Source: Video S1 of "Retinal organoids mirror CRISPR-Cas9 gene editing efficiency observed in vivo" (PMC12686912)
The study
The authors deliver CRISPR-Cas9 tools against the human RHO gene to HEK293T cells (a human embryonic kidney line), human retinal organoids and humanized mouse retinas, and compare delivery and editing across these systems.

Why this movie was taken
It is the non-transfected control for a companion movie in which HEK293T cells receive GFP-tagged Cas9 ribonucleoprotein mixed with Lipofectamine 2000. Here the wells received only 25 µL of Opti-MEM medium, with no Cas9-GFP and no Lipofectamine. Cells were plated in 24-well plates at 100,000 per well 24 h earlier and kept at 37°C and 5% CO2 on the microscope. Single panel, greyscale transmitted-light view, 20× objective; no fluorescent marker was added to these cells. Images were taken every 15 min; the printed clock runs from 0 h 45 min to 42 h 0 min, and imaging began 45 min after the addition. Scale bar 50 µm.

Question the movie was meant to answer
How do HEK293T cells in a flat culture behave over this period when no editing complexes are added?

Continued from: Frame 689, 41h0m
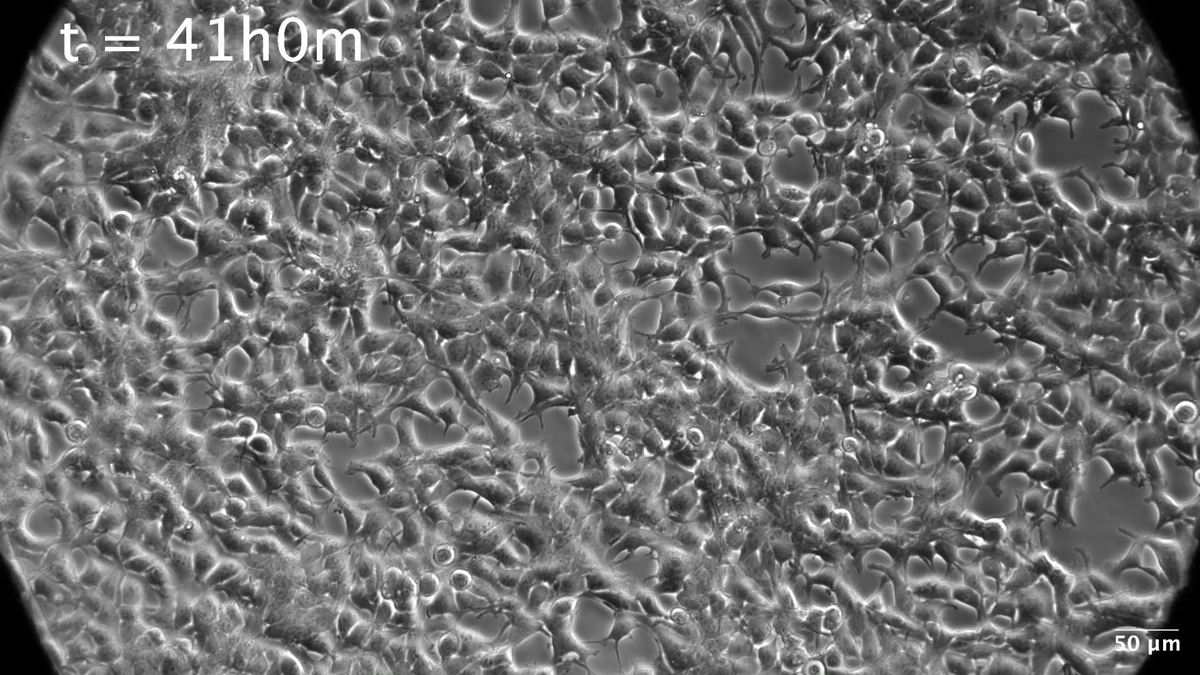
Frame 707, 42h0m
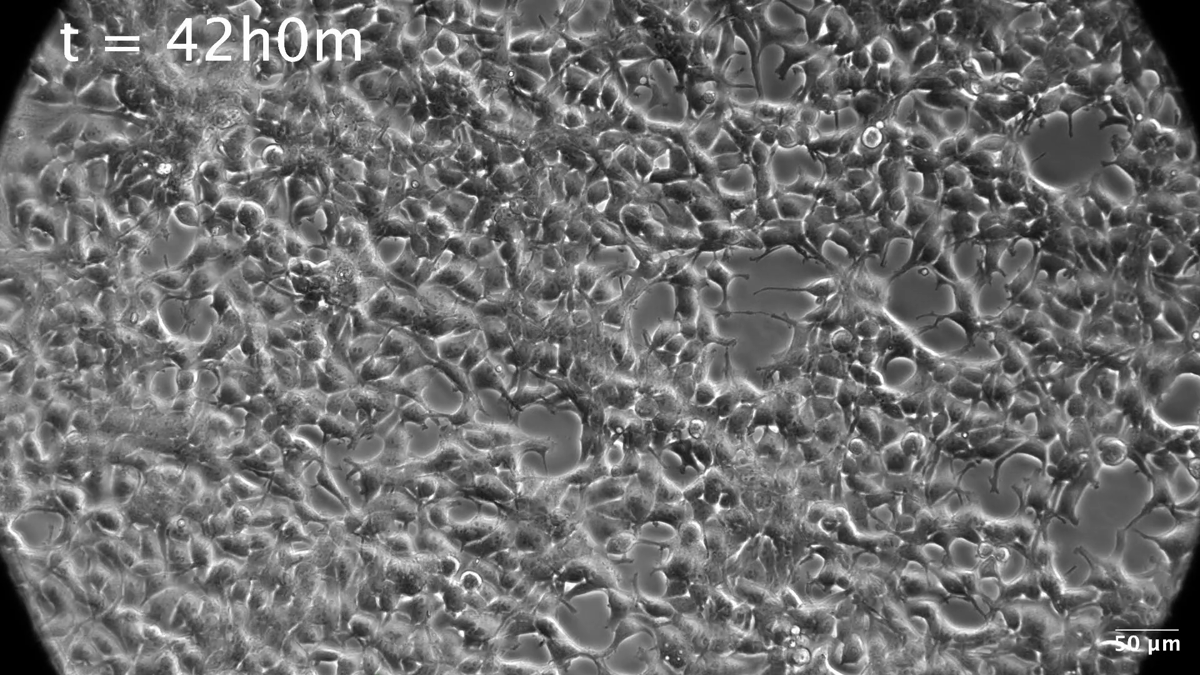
The HEK293T cells end the movie still dividing in a nearly continuous but uneven sheet. Below the right-hand gap, a bright lobed cluster became compact round cells by 41h15m and had flattened by 41h30m, fitting a blebbing division. Lower down, a rounded cell became a touching pair by 41h30m and had respread by 41h45m. Small round cells at the central gap's left margin also flattened within the last 15 minutes, probably daughters re-adhering.

The central gap's double bridge failed in part: its upper strand lost its left anchor and became a tapered spindle with a free tip, while a thin thread remains below. Traction probably exceeded adhesion there, even as cells nearly covered the lower-left clearing.

The granular round cell above the central gap is still unspread, supporting death, and bright fragments near the lower edge are ambiguous. Overall, this control shows sustained division, spreading and network remodelling to 42 h, with scattered losses, against which the transfected wells can be judged.

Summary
HEK293T cells grip the substrate with adhesions, pull on it and on one another, and give up most of that grip to divide. At 0h45m they were spread but sparse, covering about 30% of the field in small islands and chains. Over the first 15 h, islands met, merged and sometimes split as cells migrated, while round cells became touching pairs and respread, usually within about an hour. By 17h0m islands were large, and by 19h15m broad bridges were joining them into a network over roughly 70% of the field. At 27h0m this network enclosed bare gaps; narrow links broke and re-formed, probably because actomyosin traction competed with cadherin contacts and substrate adhesion. Division continued, sometimes in local bursts near 30h, 36h and after, and respreading daughters thickened bridges. Gaps shrank unevenly: the large lower-left clearing fell from about 14,000 µm² at 27h0m to 5,500 µm² by 35h15m, stalled until about 36h45m, and was nearly closed by 41h0m. At 42h0m the cells formed a dense, nearly continuous sheet over about 97% of the field. Fragmented or persistently round cells appeared occasionally, the first at 5h45m, without widespread death.

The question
Without editing complexes, HEK293T cells stay attached, migrate, divide repeatedly and progress from sparse islands (0h45m) through large islands (17h0m) and a network (27h0m, 33h30m) to near-confluence (42h0m), with few apparent losses. The movie answers this clearly for general behaviour, but only partly as a quantitative baseline. It shows one field, cells were not counted, cells can enter or leave the view, and without a death marker some blebbing divisions and deaths cannot be separated. Because the well received neither Lipofectamine nor Cas9, it also cannot by itself tell which component would cause any difference in the companion movie.

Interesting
First, two cells stayed round far longer than a normal division. One at the left group's tip was a granular sphere from about 15h30m to 38h15m and then broke up, probably dead or arrested. A very large one beside the lower-left clearing was round from 31h30m to 40h30m and became a cluster of lobes at 40h45m. That could be a delayed multipolar division or mitotic slippage in a polyploid cell; heat-stressed cancer cells made polyploid are known to divide in a multipolar way (PMC6721694). The long rounding is certain, the causes are not. Histone-labelled chromosomes plus a caspase reporter would separate these.

Second, several cells blebbed vigorously before respreading, so blebbing alone is a poor sign of death here. I am confident in the best-resolved cases, such as 24h15m to 25h0m and 32h0m to 32h45m. Blebs also form at the poles of dividing MDCK cells (PMC8654997); here they could reflect high cortical contractility. Myosin imaging, mild ROCK inhibition and a membrane-integrity dye would test this.

Third, neighbours sometimes rounded together: two joined cells by 8h30m, two more by 14h45m, and a group above the central gap near 29h30m to 30h30m. They may be sisters or cousins with similar cycle lengths, though chance or shared local conditions remain possible; confidence is low. Lineage tracking with a FUCCI reporter, compared with randomised division times, would test it.

